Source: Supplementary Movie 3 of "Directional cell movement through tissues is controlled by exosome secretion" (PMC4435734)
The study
The authors ask what secretion from late endosomes and lysosomes does in the movement of cancer cells through living tissue. They reduce two regulators of this secretion by stable shRNA knockdown (KD) in HT1080 human fibrosarcoma cells: Rab27a (docking of multivesicular late endosomes at the plasma membrane) and Synaptotagmin-7, Syt7 (fusion of these compartments with the plasma membrane). Cells are injected intravenously into chick embryos kept outside the shell and filmed in the chorioallantoic membrane (CAM), a collagen-rich tissue.

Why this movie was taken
It is the higher-magnification in vivo view of single cells, used to score cell shape and protrusions. Three panels, labelled in the frames: Sc (scrambled shRNA control) top left, Syt7-KD bottom left, Rab27a-KD bottom right; the top right is empty. Cells express GFP, shown in greyscale (bright = tumour cell); the surrounding tissue is not labelled. Fluorescence microscopy, 20x water objective, one frame every 2 min for 1 h (31 frames). No scale bar or clock in the frames.

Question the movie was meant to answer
How do cell shape and protrusion behaviour over time compare between control and knockdown cells in the CAM?

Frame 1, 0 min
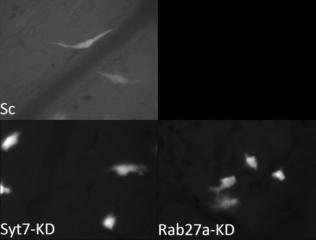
HT1080 fibrosarcoma cells carried into the CAM by the bloodstream normally leave the vessels and crawl through collagen-rich stroma. To do so, a cell pushes out an actin-driven protrusion, anchors it through integrins to matrix, and pulls its body and rear after it. Late endosomes that dock through Rab27a and fuse through Syt7 release exosomes and other cargo. In other work, Rab27a knockdown in HT1080 cells cuts the release of small vesicles, and late endosome fusion comes a minute or two before adhesions form in spreading cells (PMC7190671), so losing this secretion could leave cells unable to hold a polarised shape. The movie tests that over an hour.

At the start, the two clearly visible control cells are already spindle-shaped, each drawn into thin processes at opposite ends of a slim body, as expected of cells under tension between anchored ends. They flank a dark band that is probably a blood vessel. Most knockdown cells are compact, with short points, but the defect is not absolute: one Syt7-KD cell is stretched with ragged ends, and one Rab27a-KD cell extends a forked process from a blunt body.

Neither fronts nor rears can be assigned before anything moves. With so few cells, and some perhaps blurred by depth or still inside vessels, shape alone cannot yet be tied to lost secretion.

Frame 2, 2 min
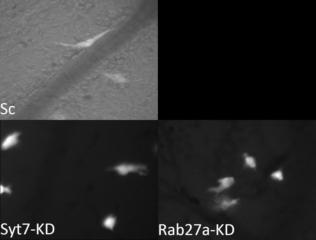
The cells mostly hold their shapes over these two minutes, as expected when protrusion and retraction of cells in dense matrix play out over many minutes. The upper control cell keeps its slim body between two long processes, which fits both ends still being held. The lower control cell seems to lose its far process, but the background brightened and the focus shifted in this panel, so faint tips could disappear without retracting.

The knockdown cells are not inert at their edges. The stretched Syt7-KD cell slightly reshapes its ragged end, and the forked process of the Rab27a-KD cell looks broader and less clearly split, probably from small local actin rearrangements, though a focus change could contribute. Three Rab27a-KD cells shift together in the same direction by similar amounts, which points to movement of the living CAM rather than crawling. No difference in protrusion dynamics between conditions can be claimed yet.

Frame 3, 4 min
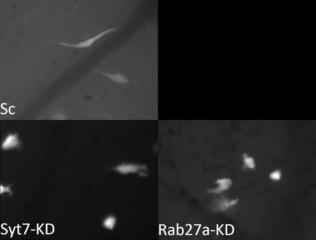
The control cells are keeping their long processes, which fits ends that stay attached to matrix while the cell holds tension between them. The upper cell remains slim and drawn out at both ends. The lower one again shows a thin tail reaching toward the probable vessel and a faint tip at its opposite end. Because these returned as focus and background recovered, the process that seemed lost at 2 min had most likely not retracted.

The knockdown cells change mainly in their short edges. The Syt7-KD cell at the panel's edge goes from elongated to more wedge-shaped, and the rightmost Rab27a-KD cell loses its points and looks rounder. The forked Rab27a-KD cell now has a clearer notch between body and process. Local actin remodelling or contraction probably drives this, though tilt or focus could contribute. Several Rab27a-KD cells again shift together, so tissue drift remains likelier than crawling.

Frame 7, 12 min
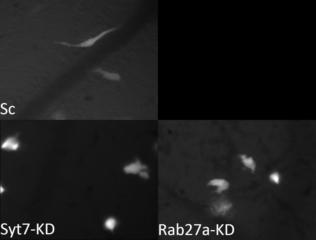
The lower control cell is now pulling up its rear. Its end beside the probable vessel stays in place and thickens, while the opposite end loses its faint tip, becomes blunt and draws in toward the vessel, mostly after 8 min. The upper control cell keeps its position and both processes, so tissue drift cannot explain this. Actomyosin contraction is probably drawing the body toward the anchored end as rear adhesions release. The process called a tail at 4 min therefore behaves more like the front, although its tip has not advanced.

The stretched Syt7-KD cell does much the same. It withdraws its long point, mostly by 8 min, while its ragged end stays nearly in place, so the body shifts toward that end by about a quarter of the cell's length, against about a third for the control; the lower Syt7-KD cell stays put. Contraction toward a held end is therefore not lost in this cell, though it then raises a short bump on its side. The compact upper Syt7-KD cell puts up a thin spike. The forked Rab27a-KD cell replaces its long process with two shorter arms. Its neighbour loses a pointed process, though it also blurs. Protrusive machinery clearly still works in both knockdowns.

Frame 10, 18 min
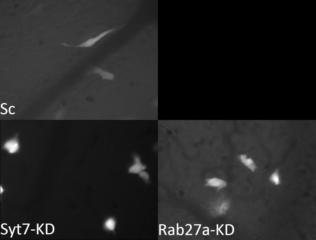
Both control cells are now shortening from one end. The lower one keeps drawing its blunt rear toward the probable vessel while the opposite end holds, continuing the contraction seen by 12 min. The upper cell's process pointing away from the vessel shortens and thins while its vessel-side tip stays put, so one anchor is probably yielding before the other. The brightening background may hide part of that thin tip.

The stretched Syt7-KD cell keeps gathering toward its ragged end as the blunt opposite end draws in, at about the control's pace. It also redistributes protrusion around its body: the side bump grows into a distinct arm and another short point is lost, so its newest arm does not point the way the body moves. The upper Syt7-KD cell's thin spike begins to shrink. The forked Rab27a-KD cell fills the notch between its arms, becomes compact and, relative to both neighbours, shifts slightly toward the side the arms pointed to, while the rightmost cell regrows a point. Actin assembly and contraction therefore still operate, and a body can follow a protrusion. A weaker or less persistent polarity axis is possible, though unproven.

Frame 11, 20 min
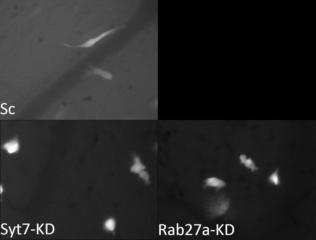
The control cells stay polarised along one axis. The upper cell's process pointing away from the vessel is now a sharp, continuous thread, slightly shorter but still attached to the body, so it has thinned and shortened without collapsing. The lower cell looks slimmer, with a faint extension at its vessel-side end that may be new protrusion. Nearby tissue specks shift the same way as its blunt rear, so the rear's small displacement is probably drift rather than further retraction.

The knockdown cells continue to remodel short edges. The branched Syt7-KD cell pulls in its side point while keeping the upper arm and the opposite lobe, and the rounded cell below it puts out a tiny point. In the Rab27a-KD panel, the lobed cell deepens the notch behind a rounded knob and tapers at its other end, while the rightmost cell sharpens its point and bulges sideways. Local actin assembly and cortical contraction probably drive these changes, though the darker background sharpens some edges. None of these cells clearly travels. The blurred cell's fading is likely defocus.

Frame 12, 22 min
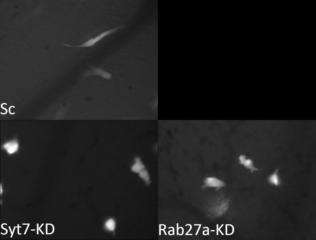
The lower control cell is strengthening its front at the vessel side. The faint extension suspected at 20 min is now broader and splays toward the probable vessel, while the body bends and narrows ahead of the blunt rear. A nearby tissue speck barely shifts, so drift does not explain this. Actin-driven spreading at the front is likely, although the darker background also makes faint processes easier to see. The upper control cell keeps its trailing process, and its vessel-side tip can be followed slightly farther along the vessel edge than before, which may be a small advance or only better contrast.

The branched Syt7-KD cell shortens its upper arm, and its opposite lobe becomes a smoother taper. The arm therefore lasted for several minutes before beginning to withdraw. In the Rab27a-KD panel, the lobed cell draws its tapered end into a finer, slightly forked tip, and the rightmost cell keeps its point. The Rab27a-KD cells' small shared displacement is probably drift, so remodelling again occurs without clear travel over these two minutes.

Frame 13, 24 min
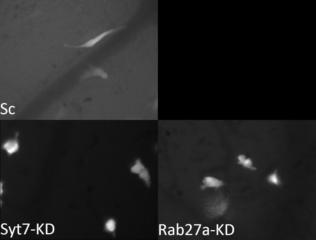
The lower control cell is now moving its whole body toward the probable vessel. Its blunt rear advances while the splayed front reaches slightly further into the vessel's edge, and the body arches between them. The upper control cell and a nearby tissue speck barely shift, so drift cannot explain this. The background also brightened, which should hide a faint front rather than extend it, so the front suspected at 20 min is better supported. Actin assembly probably pushes and anchors the front while actomyosin contraction brings up the rear. The upper cell keeps both processes, so over these two minutes it is polarised without travelling.

In the Syt7-KD panel, the compact cell at the upper edge re-extends a thin spike from the corner where one stood at 12 to 18 min, but its body stays put. Protrusion thus returns to a used site rather than starting at random, perhaps because some polarity cue or adhesion persists there. The branched cell's upper arm shortens further. The lobed Rab27a-KD cell loses the fork at its tip, and the small shift it shares with its neighbours again suggests drift. Knockdown cells can therefore start protrusions quickly, but in this interval none is visibly followed by body movement.

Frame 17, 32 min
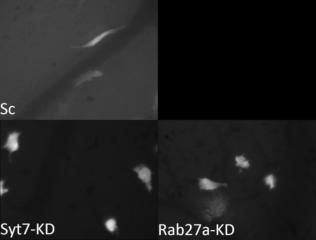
The lower control cell keeps migrating along the axis it set up earlier. Its front lengthens along the probable vessel's edge, mostly by 28 min, and its rear follows as the arched body straightens. Nearby specks do not share this displacement, so the cell is probably using the edge as a guide, although entry into the vessel cannot be judged. The upper control cell shortens the process pointing away from the vessel while its vessel-side tip holds.

Two Syt7-KD cells qualify the contrast drawn at 24 min. The branched cell bunches up, then becomes a broad body with a narrow process pointing the way it moves; its body covers nearly as much ground in these eight minutes as the migrating control, while the lower Syt7-KD cell stays put. The compact upper cell's spike thickens as the body elongates into it, then a thin tail, perhaps a retraction fibre, appears at the opposite end. Protrusion and body movement can thus still be coupled.

In the Rab27a-KD panel, the lobed cell retracts its taper and sprouts short spikes, while its left neighbour loses a short prong and extends a fine process opposite. Their bodies mainly share a small drift.

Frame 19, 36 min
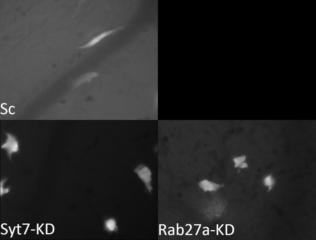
The control cells keep shortening along the single axis each already had. In the lower cell, the rear moves toward the vessel-side front by more than the small drift of nearby specks, while the front barely outpaces that drift. Contraction of the back is therefore the main activity now, although the brightened background may hide a thin front. The upper cell's process pointing away from the vessel shortens further by 34 min, before the brightening, so its trailing anchor is probably still yielding as its opposite tip holds.

The upper Syt7-KD cell loses its upper spike by 34 min, raises a curved horn at the neighbouring corner and shortens its tail. The direction it seemed to commit to at 32 min has not lasted, although the shrinking tail does fit a retraction fibre. The edge Syt7-KD cell extends an upright arm; the broad-bodied one stops advancing but keeps its narrow leading process.

In the Rab27a-KD panel, the left cell partly withdraws its fine process, the lobed cell becomes more angular, and the rightmost rounds up above a thin tail. Actin and contraction remain active, but without clear travel.

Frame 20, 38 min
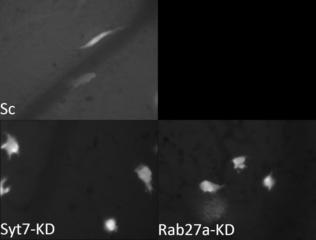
The lower control cell is still drawing up its rear. Its trailing end moves toward the vessel-side front while nearby specks stay still, so contraction, probably by actomyosin, is shortening the cell. Its front holds position and becomes blunter. The background has now darkened, which should reveal a thin front, yet none appears further along the vessel, so the front has probably paused rather than been hidden as I allowed at 36 min. The upper control cell holds its shape.

The upper Syt7-KD cell's curved horn thins and fades within minutes of forming, while a small point appears beside its tail; the body stays put. The broad Syt7-KD cell narrows sharply where its body meets its leading process, probably by local contraction.

The rightmost Rab27a-KD cell extends a new spike opposite its thin tail and becomes pointed at both ends, while the lobed cell draws in a side lobe. Knockdown edges thus keep turning over without visible travel, though two points at opposite ends could still mark a forming axis.

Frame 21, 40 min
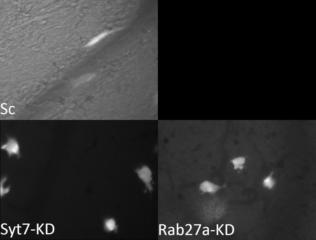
The upper control cell shortens again along its existing axis: its process pointing away from the vessel draws in while the opposite tip still reaches the vessel edge and a nearby speck stays put. This fits slow yielding of the trailing anchor, though much stronger background light may hide the thinnest part of the tip. The lower control cell pauses; its rear moves no more than the specks beside it, so the contraction seen at 38 min has not continued. The brighter tissue view gives the dark band clearer borders, supporting the idea that both cells lie along a vessel.

The rightmost Rab27a-KD cell loses most of its lower tail while its upper spike lengthens into a tilted thread, so the two-ended shape of 38 min is resolving toward one end. Its left neighbour's fine process thins to a faint thread. The upper Syt7-KD cell has lost its horn and shortened its tail. Most knockdown protrusions still turn over within minutes without visible travel, although background changes in both panels could exaggerate the loss of faint tips.

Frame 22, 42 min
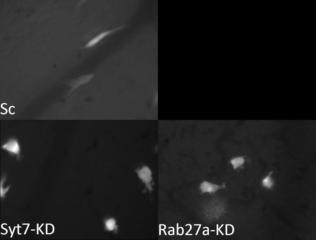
The lower control cell is probably restarting its front after the pause at 38 to 40 min. Its vessel-side end now splits into two fine processes, one running along the vessel edge and one reaching over the dark band. The darker background makes them easier to see, but the front was blunt when the background was also dark at 38 min, so they probably formed since. They spread toward either side of a small dark spot at the vessel edge, perhaps a side branch, that stayed in place as the cell approached. Branching could let actin-driven tips test alternative anchorage sites. Its rear barely moves. The upper control cell still has a faint trailing thread, so the shortening I read at 40 min was at least partly masking by bright background.

The left Rab27a-KD cell's fine process is thicker and ends in a small knob, so it has not collapsed, while the lobed cell smooths its lower edge. The rightmost cell's spike lengthens slightly and firms. The upper Syt7-KD cell loses its top bump and becomes triangular, and the edge cell's curved arms straighten into a V. Knockdown cells thus keep remodelling, and can hold a process for minutes, without clear travel in this interval.

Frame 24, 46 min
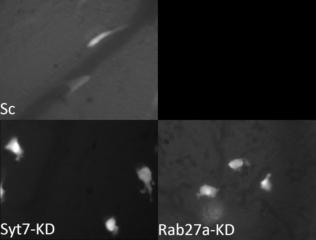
The left Rab27a-KD cell is reversing its shape axis without travelling. The knobbed process it held at 42 min shortens by 44 min and is a stub by 46 min, while a new process emerges from the opposite side and ends in its own small knob. Growth begins before withdrawal is complete, so actin assembly is probably shifting between competing edges; weak anchorage could contribute, but remains untested. The lobed cell smooths into an oval with a thin curved process, and the rightmost cell's spike thickens.

The lower control cell resumes drawing its rear toward the vessel while nearby specks hardly move, probably through actomyosin contraction. Its front stays broad at the vessel edge and keeps the thread over the dark band, though its tip is harder to follow against the brighter tissue. The upper control cell's trailing end looks blunter as its opposite tip reaches slightly farther, suggesting modest advance.

The upper Syt7-KD cell withdraws its side point, lengthens its tail and begins to shift toward the tail side, so that tail may mark a new front. The broad Syt7-KD cell's narrow process is longer and finer, with a short side hook, while its body waits. The edge cell's V disappears, though it may be leaving view.

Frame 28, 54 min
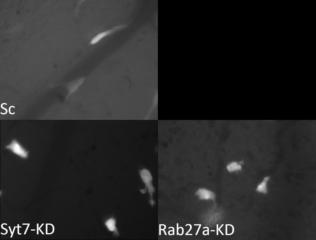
Both control cells keep advancing their rears along their existing axes. The lower cell's trailing end moves toward its vessel-side front while the front extends a little along the vessel edge and its thread lengthens over the dark band; the upper cell shortens from behind as its leading tip holds. A nearby speck stays put, so contraction and forward pull, probably by actomyosin against an anchored front, explain this better than drift.

Two Syt7-KD cells now advance as well, at a similar slow pace, while the lower one stays put. The upper cell extends a broad, blunt lobe on its tail side as the tail itself disappears, and its opposite point is drawn along behind, so that side is a front rather than a retracting rear. The right-edge cell, the one that was stretched at the start, narrows into a longer, knobbed process and its body begins to move toward the knob. Protrusion comes first and the body follows.

The left Rab27a-KD cell switches direction again: it withdraws its knobbed process by 50 to 52 min as a fine thread emerges from the opposite lower corner. The lobed cell replaces its curved process with a short forked one, and the rightmost cell spreads its base but keeps its spike. Their bodies mainly share drift. Axes look least durable in the left Rab27a-KD cell.

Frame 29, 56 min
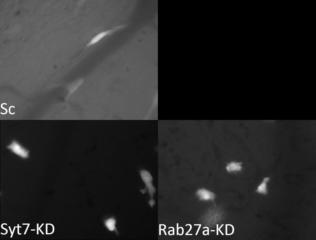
The upper control cell is pushing out a new extension at the end I had called its rear. That end was blunt at 54 min and now tapers to a sharp point beyond its old margin, while the opposite tip keeps its hold at the vessel edge. Drift of the nearby speck is much smaller, and the brighter background should hide a thin tip rather than create one, although sharper focus could help reveal it. Renewed actin assembly at this pole is likely, so my reading of steady advance needs qualifying: the cell has kept one axis, but not one fixed front. The lower control cell's rear shifts only about as far as the specks, so its contraction has probably paused.

The lobed Rab27a-KD cell withdraws its forked process within these two minutes, and the left cell's thread fades. The upper Syt7-KD cell draws in its side point and becomes blocky, while the lower cell's tail thins. Rab27a-KD protrusions again turn over without clear body travel, whereas the upper and right-edge Syt7-KD cells creep on in the directions they took by 54 min.

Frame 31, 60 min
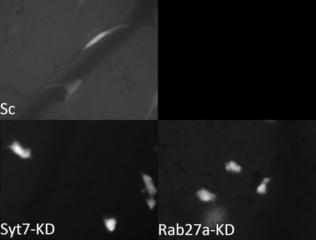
The control cells end the hour extended along the vessel. The upper cell's new extension at its former rear has lengthened and the body has slimmed, while the opposite tip holds and nearby specks stay put. Renewed actin-driven protrusion at that pole, resisted by the far anchor, is therefore likely. The lower cell has a forked front: one process follows the vessel edge and a long thread crosses the dark band. That thread is the branch seen at 42 min, now longer, so this second tip has been held for about 18 min. The cell's rear draws in only slightly.

The upper Syt7-KD cell bends and extends its blunt end while its opposite point follows, so its slow advance continues. The lower cell loses its tail by 58 min. The right-edge cell's body shifts toward its knob across a thin neck, suggesting forward pull. In the Rab27a-KD panel, the upper cell becomes lobed and the rightmost pinches its spike, which has lasted since about 40 min, without clear travel.

Shapes stay more slender and axes look more durable in the controls, but two Syt7-KD cells also travelled. With two control cells the difference remains suggestive, and its link to lost secretion untested here.

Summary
HT1080 cells cross tissue by extending actin-driven protrusions, gripping matrix and contracting their rear. In other work, late endosome fusion comes just before adhesions form, and exosome secretion supports directional migration (PMC7190671).

At 0 min both well-seen control cells were spindles beside a probable vessel. The lower one drew in its far end by 18 min, arched toward the vessel by 24 min, lay along its edge by 32 min and ended with a forked front, having travelled nearly two of its own lengths. One branch crossed the dark band from 42 min to the end. The upper one stayed polarised and shortened its trailing process with little net travel, then extended that end again from 56 min.

Knockdown cells stayed active, mostly replacing spikes, lobes and tails within minutes. The Syt7-KD cell stretched at the start, later at the right edge, moved about one body length: toward its ragged end by 20 min as fast as the control, then turning and pausing. The upper Syt7-KD cell wandered for 40 min, then advanced about half a length; the lower one stayed put. The Rab27a-KD cells mainly shared a drift, but the left one shifted about half a length relative to its neighbours by 24 min and partly returned.

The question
The movie answers partly. Control cells are slender, about five and three times as long as wide, with processes on one lasting axis; knockdown cells are mostly one to two times as long as wide. Knockdown protrusions are shorter and more often change side, most clearly in the left Rab27a-KD cell (42 to 54 min), yet the rightmost Rab27a-KD cell keeps one spike from about 40 min. The knockdowns abolish neither protrusion nor rear contraction, and two Syt7-KD cells travel.

The difference therefore seems to lie in slenderness and in how long protrusions keep one orientation, more than in the ability to make them or move. In the study's lower-magnification movies, followed over hours, marked control cells travel far while knockdown tracks stay short, which fits poor persistence. With two control cells here, a few knockdown cells, unequal backgrounds and no rescue or secretion readout, the contrast remains suggestive and its cause untested. Syt7 loss need not simply block secretion: fibroblasts lacking it still release lysosomal contents, through less restricted fusion pores (PMC439782).

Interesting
The control cells align with the vessel edge, and the lower one turns to follow it (18 to 42 min). Perivascular matrix may guide them; alignment is clear, guidance only moderately likely. Location could explain part of the shape difference. In a lower-magnification movie, a Rab27a-KD cell lying along a vessel is also slender yet ends near its start, and control cells travel well away from large vessels, so location may shape cells more than it makes them persist. Comparing cells matched for distance to labelled vessels and collagen would test this.

The left Rab27a-KD cell starts a new process before losing the opposite one (42 to 46 min). Competing fronts may share a limited pool of actin regulators, or weak adhesion may free one end. The overlap is fairly clear, its cause speculative. Rac activity and adhesion reporters, with locally supplied fibronectin or exosomes, could separate these.

The right-edge Syt7-KD cell sends out a fine process from about 42 min, forms a knob on it, and its body moves toward the knob across a narrow neck by 60 min. A held leading tip fits this order best; squeezing through a matrix gap or a fragment about to detach remain possible. Confidence is moderate for the order, low for the mechanism; confocal imaging with membrane, nuclear and collagen labels would decide.

